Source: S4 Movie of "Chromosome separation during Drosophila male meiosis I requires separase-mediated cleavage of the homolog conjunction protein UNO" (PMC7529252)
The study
In Drosophila males, homologous chromosomes are held together as pairs (bivalents) before the first meiotic division without crossing over. The authors study UNO, a previously uncharacterised protein, in spermatocytes, using mutants, tagged proteins and live imaging of cells released from dissected testes.

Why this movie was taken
It follows tagged UNO through meiosis I in a spermatocyte that also has its normal, untagged UNO (uno+ background), for comparison with cells in which the tagged protein replaces the normal one. Magenta is His2Av-mRFP, a histone that marks chromosomes; green is UNO-EGFP, expressed in spermatocytes with the bam-GAL4 driver. Single panel, one representative spermatocyte. Each frame is a maximum intensity projection of 30 spinning disc confocal planes 762 nm apart (60x objective), taken every 45 s. The printed clock (h:mm:ss) runs from 0:00:00 to 1:04:30. Scale bar 3 µm.

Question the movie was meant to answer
Where is UNO-EGFP in the cell during meiosis I, and does its signal change as the chromosomes go through the division?

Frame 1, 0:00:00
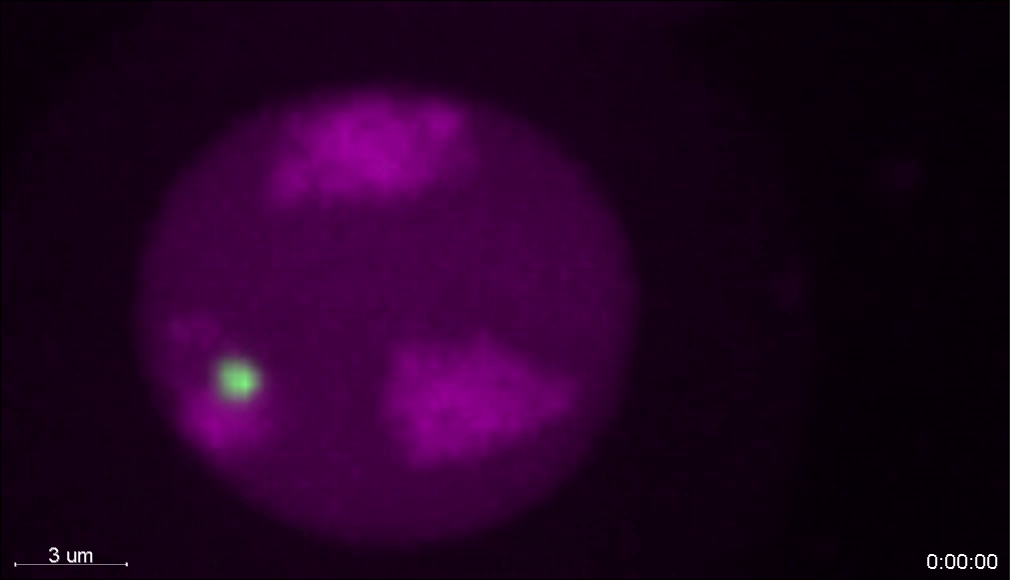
A Drosophila primary spermatocyte must hold each pair of homologs together until meiosis I, then let them part, and in males it does this without crossovers or a synaptonemal complex. Other work shows that X and Y pair through repeats in the rDNA, and that the proteins MNM and SNM keep homologs joined (PMC6538143), with Teflon needed on the autosomes. At division, spindle microtubules pull homologous kinetochores toward opposite poles, so this linkage must resist the pull until anaphase and then give way. UNO-EGFP lets us ask whether UNO sits where homologs are joined and whether it leaves as they separate; the normal UNO also present means the tagged copy need not carry the function alone.

The cell is still in late prophase I. His2Av-mRFP marks three well-separated chromatin territories, loose and irregular rather than compact, lying toward the edge of a round nucleus about 13 µm across. Diffuse nucleoplasmic histone ends sharply at the nuclear boundary, so the envelope probably still confines it. The two large territories are probably the bivalents of chromosomes 2 and 3, the smaller one the X-Y pair, perhaps with the tiny fourth nearby. UNO-EGFP is concentrated in one focus, under 1 µm wide, at this smaller territory, as expected for an X-Y pairing site. With the signal strongly brightened, specks only about 2% as bright also appear on one large autosome and on the faint part of the sex territory. These are probably real, since conjunction proteins are reported as far smaller dots on autosomal bivalents, not always above background (PMC9767379).

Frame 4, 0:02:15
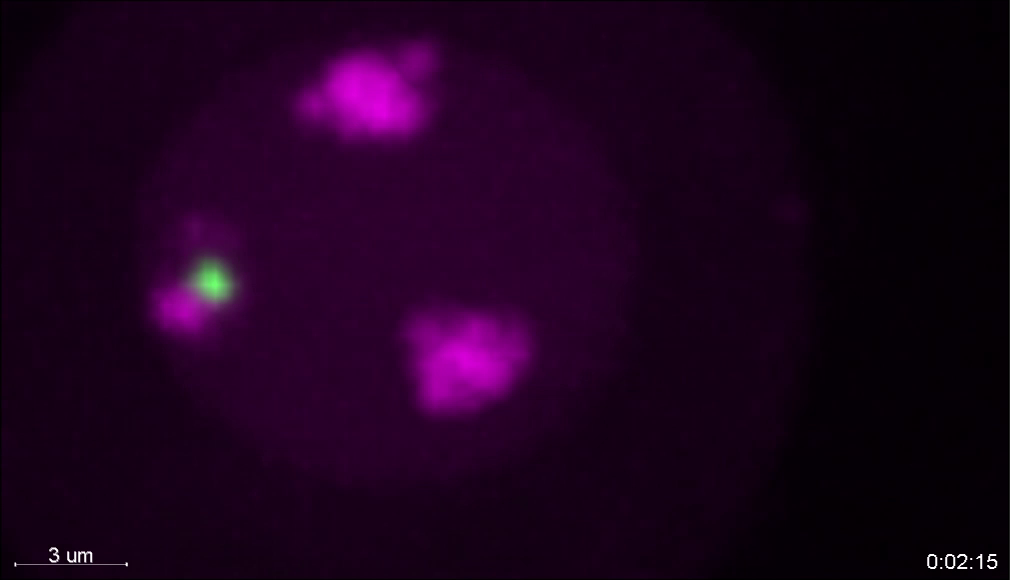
The spermatocyte is leaving prophase: its chromosomes compact into discrete bivalents while its nucleus stops retaining free histone. The two autosomal territories shrink, most abruptly between 0:01:30 and 0:02:15, from about 5 µm across to 3.5-4 µm, and their His2Av-mRFP brightens as the same chromatin packs more tightly, probably through condensin activity as Cdk1 activity rises. The picture at 0:00:45 repeats the first, so it does not show a pause. Nucleoplasmic histone in excess of the cytoplasm falls by more than half, again mostly in the last 45 s, as the cytoplasm brightens slightly and the nuclear edge blurs, so the nuclear envelope has probably become permeable. Some free histone may also have been bound by chromatin. In Drosophila spermatocytes, a B-type lamin and envelope-derived membranes persist around the spindle (PMC5004606), so this need not mean complete disassembly.

UNO-EGFP remains a single compact bright focus, now lying between a brighter and a fainter chromatin mass, possibly X and Y. Its retention suggests that UNO is bound at the pairing site rather than freely diffusing, and that neither condensation nor loss of the nuclear barrier releases it.

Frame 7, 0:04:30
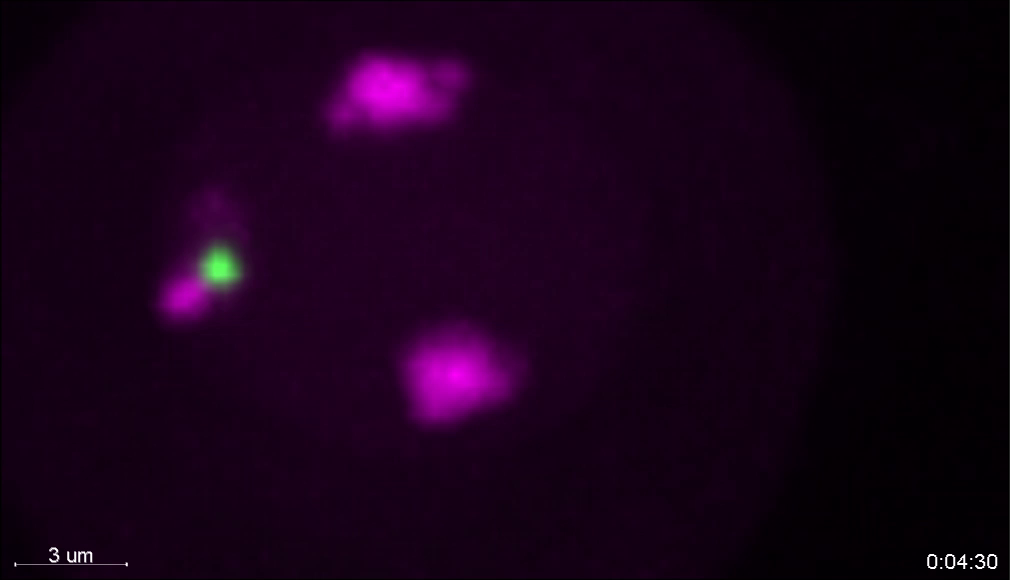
The spermatocyte completes most of the loss of its nuclear barrier while the bivalents keep condensing, which places it in prometaphase I or just entering it. The loss that was steepest just before 0:02:15 continues: by 0:03:45 nucleoplasmic histone drops to nearly the cytoplasmic level, with about a quarter of its original excess left, and by 0:04:30 only a trace of the nuclear outline remains. The autosomal bivalents become smaller and brighter, and the brighter part of the putative X-Y pair tightens into a compact rod. The bivalents shift by less than 1 µm, partly with the cell, and stay far apart, so there is no sign yet of spindle-driven congression. Other work finds about 5 minutes between nuclear envelope breakdown and the first kinetochore-microtubule interactions (PMC5957430), which would fit this quiet phase.

UNO-EGFP stays a single bright focus, undimmed, between the bright rod and the fainter chromatin. This strengthens the case that UNO is held at the X-Y junction, since a freely diffusing pool would probably have dispersed as the barrier opened. The faint UNO specks, seen only when strongly brightened, now lie on both large autosomes.

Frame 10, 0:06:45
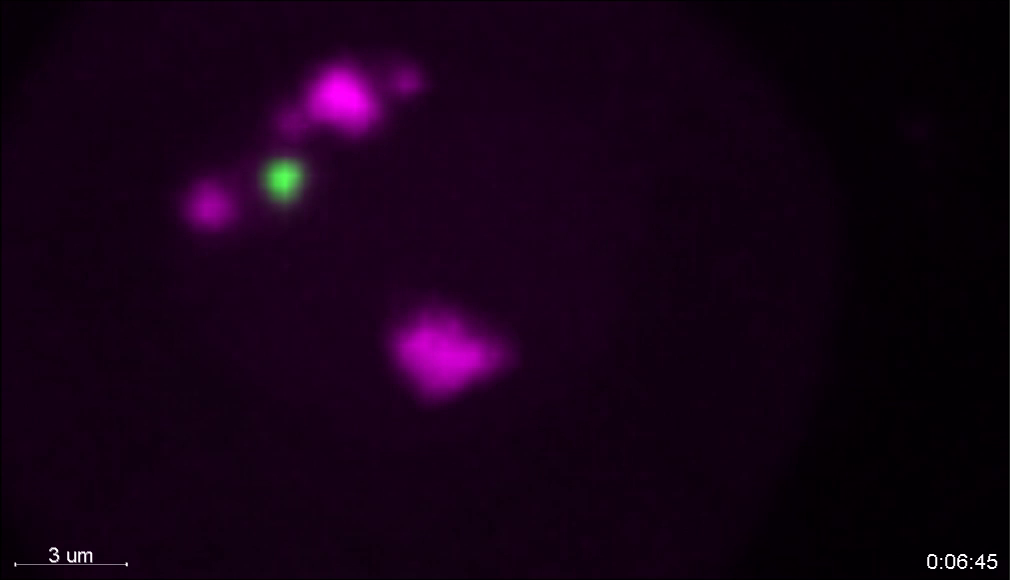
The spindle has probably begun capturing chromosomes, placing the spermatocyte in prometaphase I. The putative X-Y pair shifts slightly by 0:05:15; the picture at 0:06:00 repeats that one, and by 0:06:45 the UNO focus has moved nearly 3 µm toward an autosomal bivalent and the histone-bright rod about 1.5 µm. The autosomes move much less, so whole-cell drift cannot explain this; a kinetochore newly caught by microtubules could.

The focus now lies about 2 µm from the rod, up from 1 µm, with little histone between. The faint partner chromatin is no longer distinct; it may have condensed or overlap the nearby autosomal bivalent in projection. One reading is that the X-Y pair is being stretched across its pairing site, though rotation could also widen the gap. UNO stays one compact, undimmed focus, so this movement neither splits nor disperses it.

That autosomal bivalent compacts further, with small lobes now distinct on opposite sides, possibly centromeric regions pulled apart, or fourth chromosomes. Any UNO on it amounts to specks of about 2% of the sex-chromosome focus, so its homologs are held with far less of the tagged protein.

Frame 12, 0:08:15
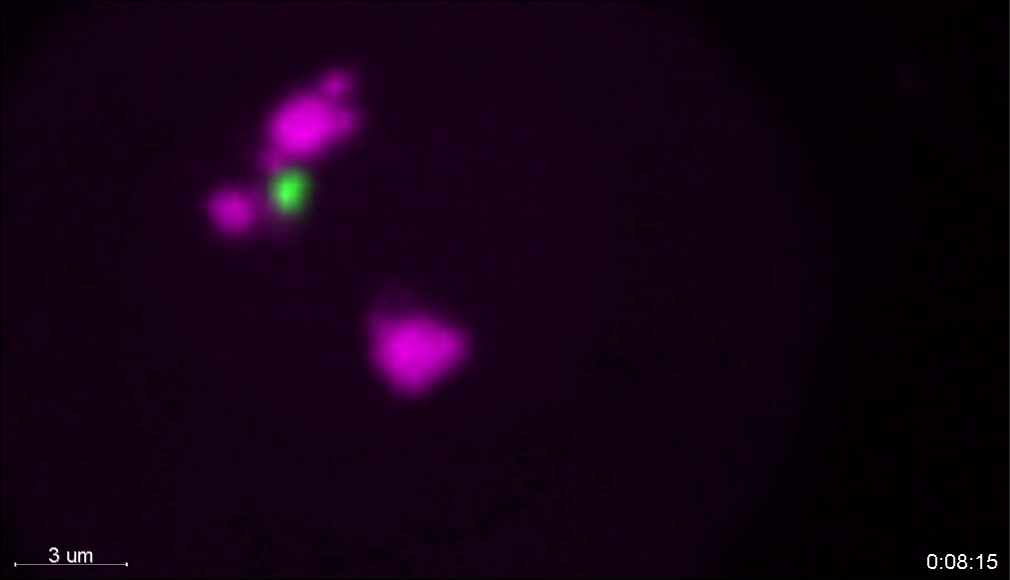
The spermatocyte is still in early prometaphase I: the bivalents are jostled and turned without lining up, as expected while microtubule attachments form and detach. The gap between the UNO focus and the histone-bright rod closes from about 2 to 1 µm by 0:07:30, then reopens to about 1.6 µm as UNO swings back toward the neighbouring autosome. This reversal weakens the earlier idea of steady stretching across the X-Y junction; intermittent pulling or tumbling in three dimensions fits better. Faint histone now borders UNO beside the rod, possibly the partner chromatin lost from view earlier.

The neighbouring autosomal bivalent turns roughly 30° with its two end lobes still attached, then moves about 1 µm, mostly in the last 45 s. This would fit kinetochores being pulled, though no spindle is labelled. The other autosome becomes more compact and remains distant.

UNO stays a single bright focus through these movements, so its binding site, and probably the X-Y linkage, remains intact.

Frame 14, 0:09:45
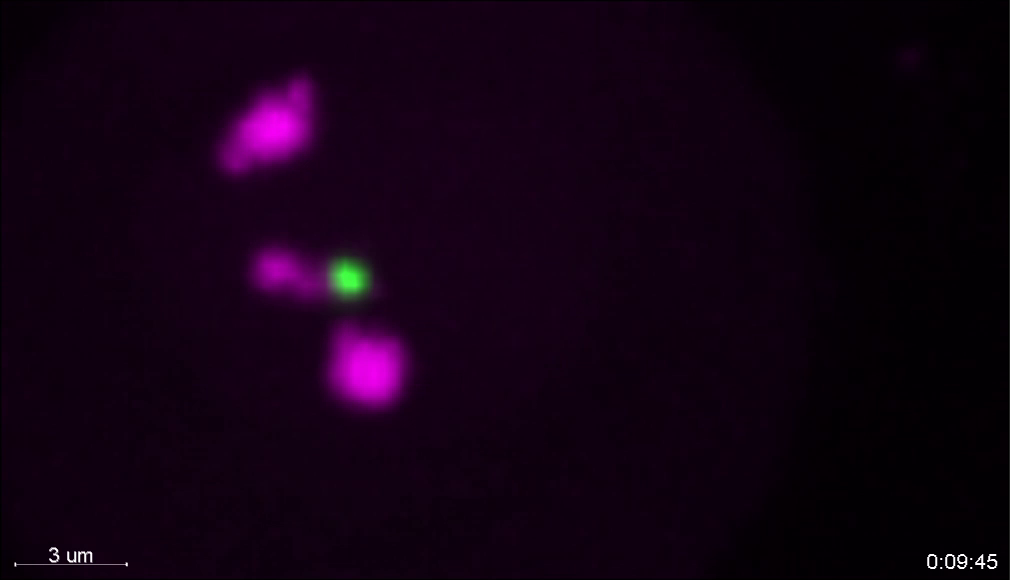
The putative X-Y bivalent now travels as a unit, leaving one autosome and approaching the other, the kind of excursion expected in prometaphase I as kinetochores gain and lose microtubules. Its UNO focus first moves about 1.5 µm to overlap the histone-bright rod, then over 3 µm in the last 45 s. The rod follows by only half that, so the pair also turns or stretches. The autosomes shift about 1 µm or less per step and in other directions, so cell drift cannot be the cause; motor-driven movement along microtubules is likely, though none are labelled.

A thinner histone lobe now links the rod to UNO, and only a trace lies beyond it, so this projection does not clearly show UNO between two partners. The autosome left behind keeps the lobe that bordered UNO, so that contact was probably transient proximity. The other autosome tightens from about 2.5 to 2 µm, or turns end-on.

UNO stays one bright focus, implying firm attachment to the sex chromosomes.

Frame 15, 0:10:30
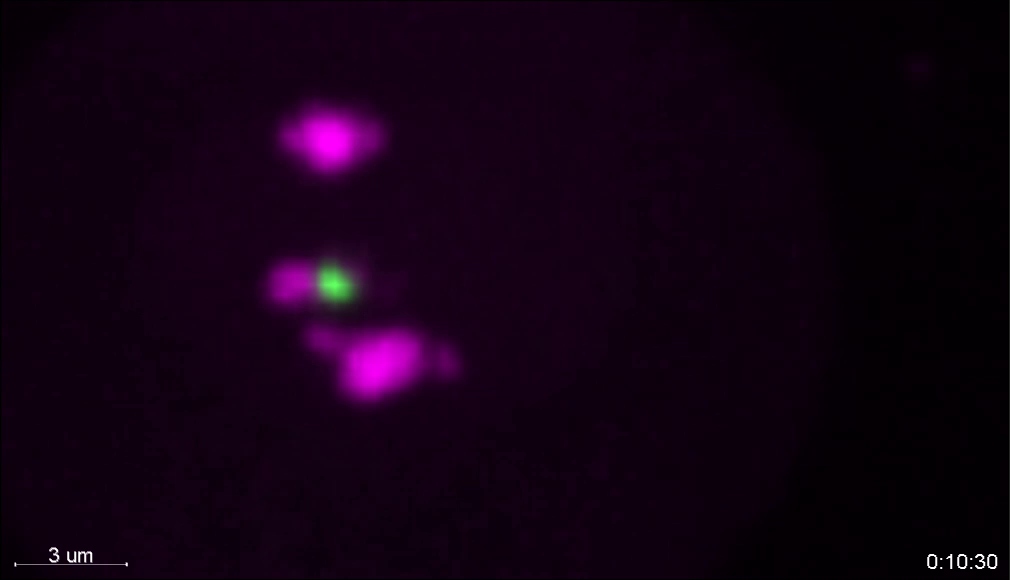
The bivalents are probably becoming bi-oriented: for the first time, all three lie along roughly the same axis, as expected when homologous centromeres are pulled toward opposite spindle poles. The distant autosome turns about 45° and moves 1.6 µm, bringing its two opposite lobes into line with the axis from the histone-bright rod to UNO. The other autosome now shows a lobe on each side, over 3 µm apart and only slightly tilted from that axis. These lobes are probably centromeric chromatin drawn out under tension, though one could be a fourth chromosome. Their appearance makes the earlier apparent tightening of this autosome more likely an end-on view.

The bivalents' centres also fall closer to a line across this axis, an early hint of congression. UNO moves less than 0.5 µm while the rod closes to about 1.2 µm, so the putative X-Y pair shortens or turns in depth. Faint histone borders UNO's far side, possibly the partner. UNO remains one focus, perhaps slightly dimmer, with no clear loss.

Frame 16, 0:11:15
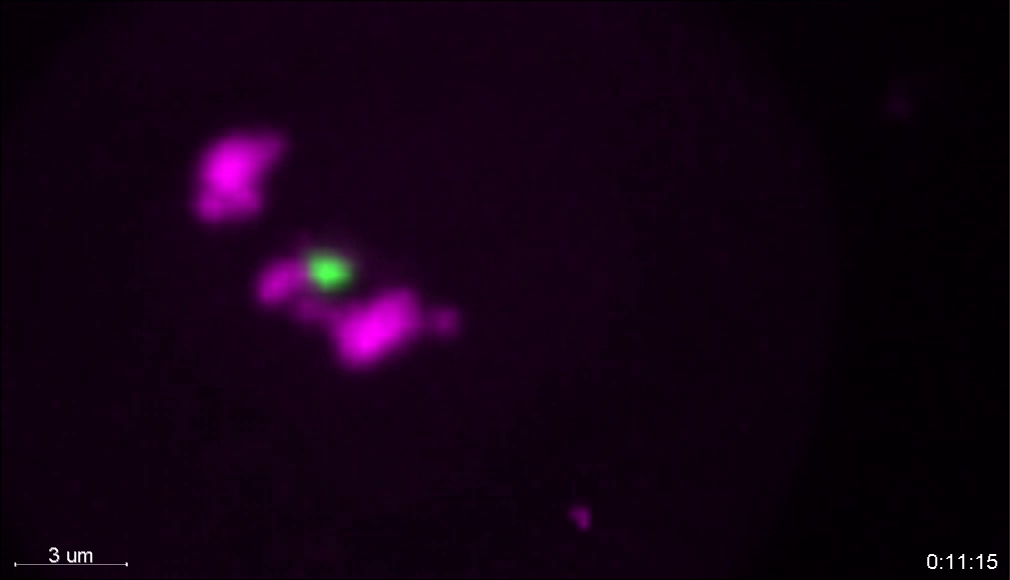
Prometaphase I is still reorienting the bivalents, so the shared axis at 0:10:30 was not stable bi-orientation. The distant autosome moves nearly 3 µm and turns about 45°, while the other autosome shifts about 1 µm toward the putative X-Y pair with its side lobes still on their old axis. Such unequal movements fit kinetochores losing and regaining microtubules, as happens while wrong attachments are corrected, though no spindle is labelled. The two autosomes end slightly closer, about 5.5 µm apart, with the sex pair roughly between them, so some congression remains possible.

The sex pair shifts less than 0.5 µm. UNO remains one compact focus beside the histone-bright rod, no dimmer than before, so the slight dimming suspected earlier is not a trend. An autosomal lobe again comes near the pair, without UNO spreading onto it.

A small histone spot appears about 7 µm away, possibly a fourth chromosome entering the imaged volume, or a fragment. It carries no detectable UNO.

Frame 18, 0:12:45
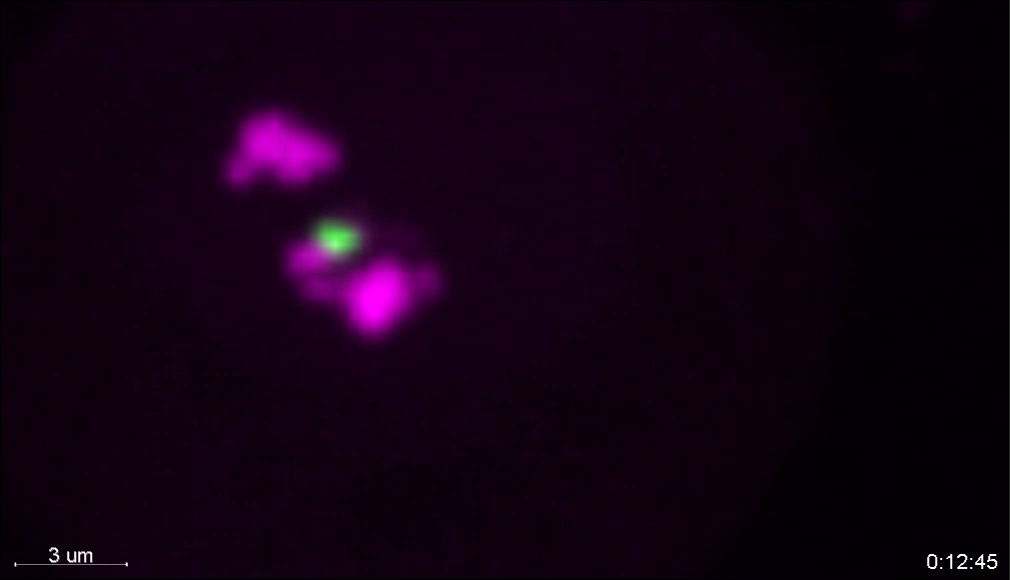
The autosomal bivalents are probably returning toward bi-orientation after the disturbance at 0:11:15. The distant autosome turns by about 40° and moves about 1.5 µm, bringing its lobes onto opposite sides, nearly parallel to the lobes of the other autosome. This would fit homologous centromeres being drawn toward opposite poles, though neither kinetochores nor spindle are labelled. Congression also advances: the autosomes now lie about 4.7 µm apart, down from 5.5, with the sex pair still between them. The sex pair and nearer autosome shift together by slightly under 1 µm, which may be partly cell drift. The cell looks identical at 0:12:00 and 0:11:15, so this may be a repeated image rather than a real pause.

The histone-bright rod closes to about 1 µm from UNO and partly overlaps it, while only faint chromatin borders UNO's far side. UNO remains one compact focus without clear loss, consistent with an intact X-Y linkage. The small distant histone spot disappears, so its identity as a fourth chromosome remains unsupported.

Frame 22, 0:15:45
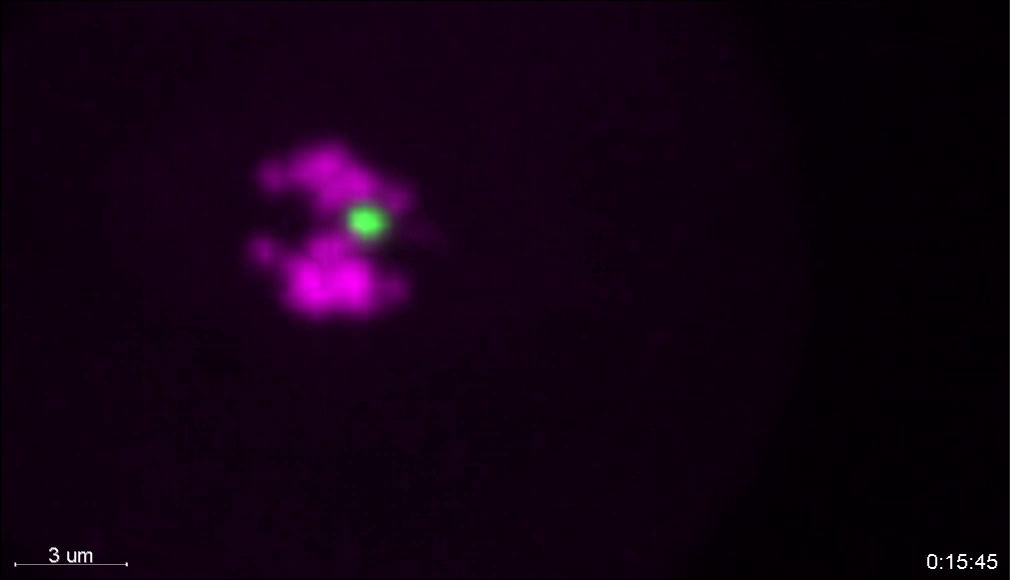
The bivalents are gathering into a metaphase-like group, probably because opposing pulls on their homologous kinetochores are becoming balanced. The two autosomes close from about 4.7 to 2.7 µm apart, mostly after 0:15:00. By 0:15:45 each has a small histone lobe on either side, 3-4 µm apart, along nearly parallel axes. This is the clearest evidence yet of shared bi-orientation, with the lobes probably centromeric chromatin drawn poleward, although some could be fourth chromosomes. The pictures repeat in pairs, as suspected earlier, so the apparent pauses say nothing about chromosome speed.

The sex pair stays between the autosomes. Its histone-bright rod now overlaps the nearer autosome in projection, about 1.2 µm from UNO, and faint chromatin lies beyond UNO on the opposite side. That roughly matches the autosomal axis, as expected if UNO marks the junction of a bi-oriented X-Y pair, but the partner is too faint to be sure. UNO remains one compact, undimmed focus, so congression has not released it.

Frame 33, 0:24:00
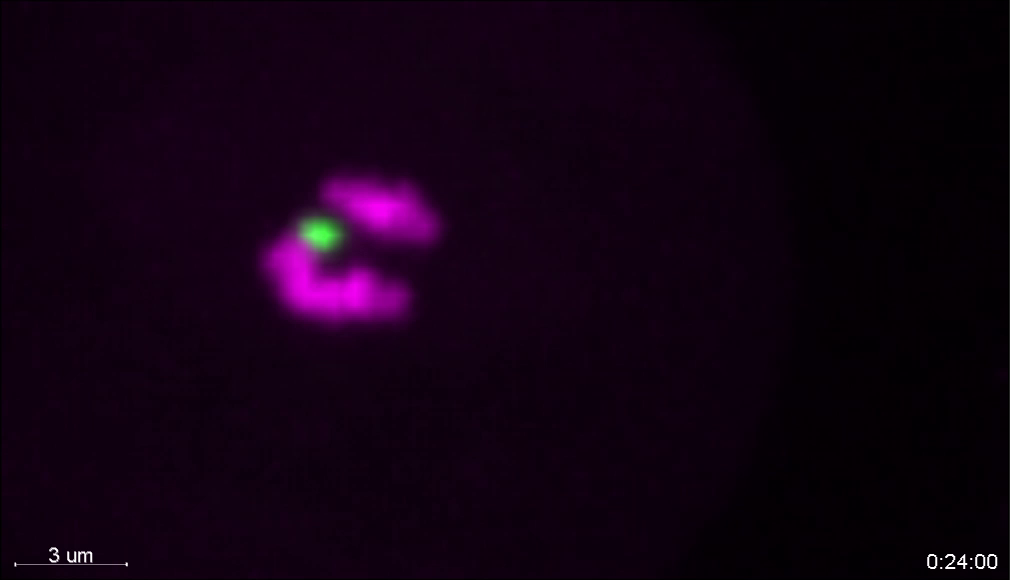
The spermatocyte is holding its bivalents in a metaphase-like group, with no lasting homolog separation for over 8 minutes. A spindle checkpoint may still be waiting for stable attachments, though this movie does not report checkpoint activity, and a stable plate of 15-20 minutes is reported for wild-type cells (PMC6538143). The two autosomal bivalents stay about 2.5 µm apart and roughly parallel, jostling by a micron or less, and their side lobes become less distinct. One is pulled out along the shared axis: it lengthens from about 3.7 µm at 0:19:30 to 4.3 µm at 0:23:15, with a waist dividing it into two halves, then shortens to 3.3 µm by 0:24:00 with the waist gone. That looks like poleward tension straining the homolog linkage, which holds, although tilting in depth could contribute.

The sex pair also shifts. UNO crosses between the autosomes by 0:18:00, ending about 1 µm toward the opposite end of their shared axis, and then stays near there. The histone-bright rod now forms a curved arm joining UNO to one autosome in projection. The faint chromatin beyond UNO is gone from view, which weakens the earlier hint of a bi-oriented X-Y pair; the pair may still be shifting between poles. UNO remains one bright focus, so this prolonged alignment does not release it.

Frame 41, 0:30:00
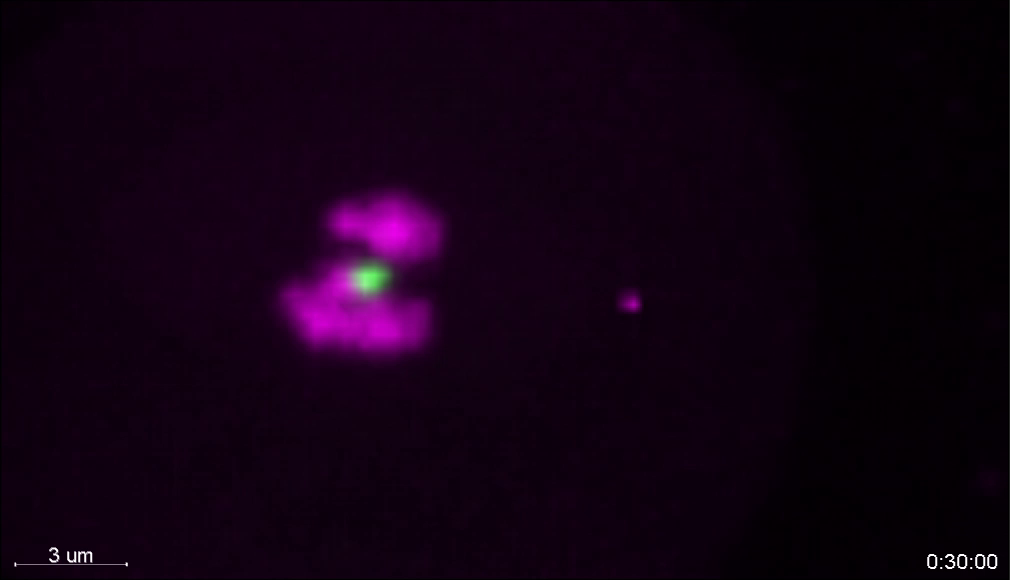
The sex pair moves back into the middle of the metaphase-like group, as expected if it is bi-orienting and the pulls on its two sides are evening out. In the first 45 s UNO shifts about 1 µm inward along the autosomes' shared axis, then roughly keeps that place, so its off-centre position at 0:24:00 was not a settled one. The histone-bright arm shortens and folds against the nearer autosome, still ending at UNO and lying mainly toward one presumed pole. No partner chromatin is distinct on the opposite side, so bi-orientation of X and Y remains unproven.

The autosomes stay close and roughly parallel, with no homolog separation, so the cell has not entered anaphase. UNO remains a single compact focus without clear loss, as expected if the linkage is still needed.

A histone spot without UNO, perhaps the one first seen near the edge of the field at 0:29:15, would have moved about 7 µm in 45 s. A drifting fragment is more likely than a fourth chromosome.

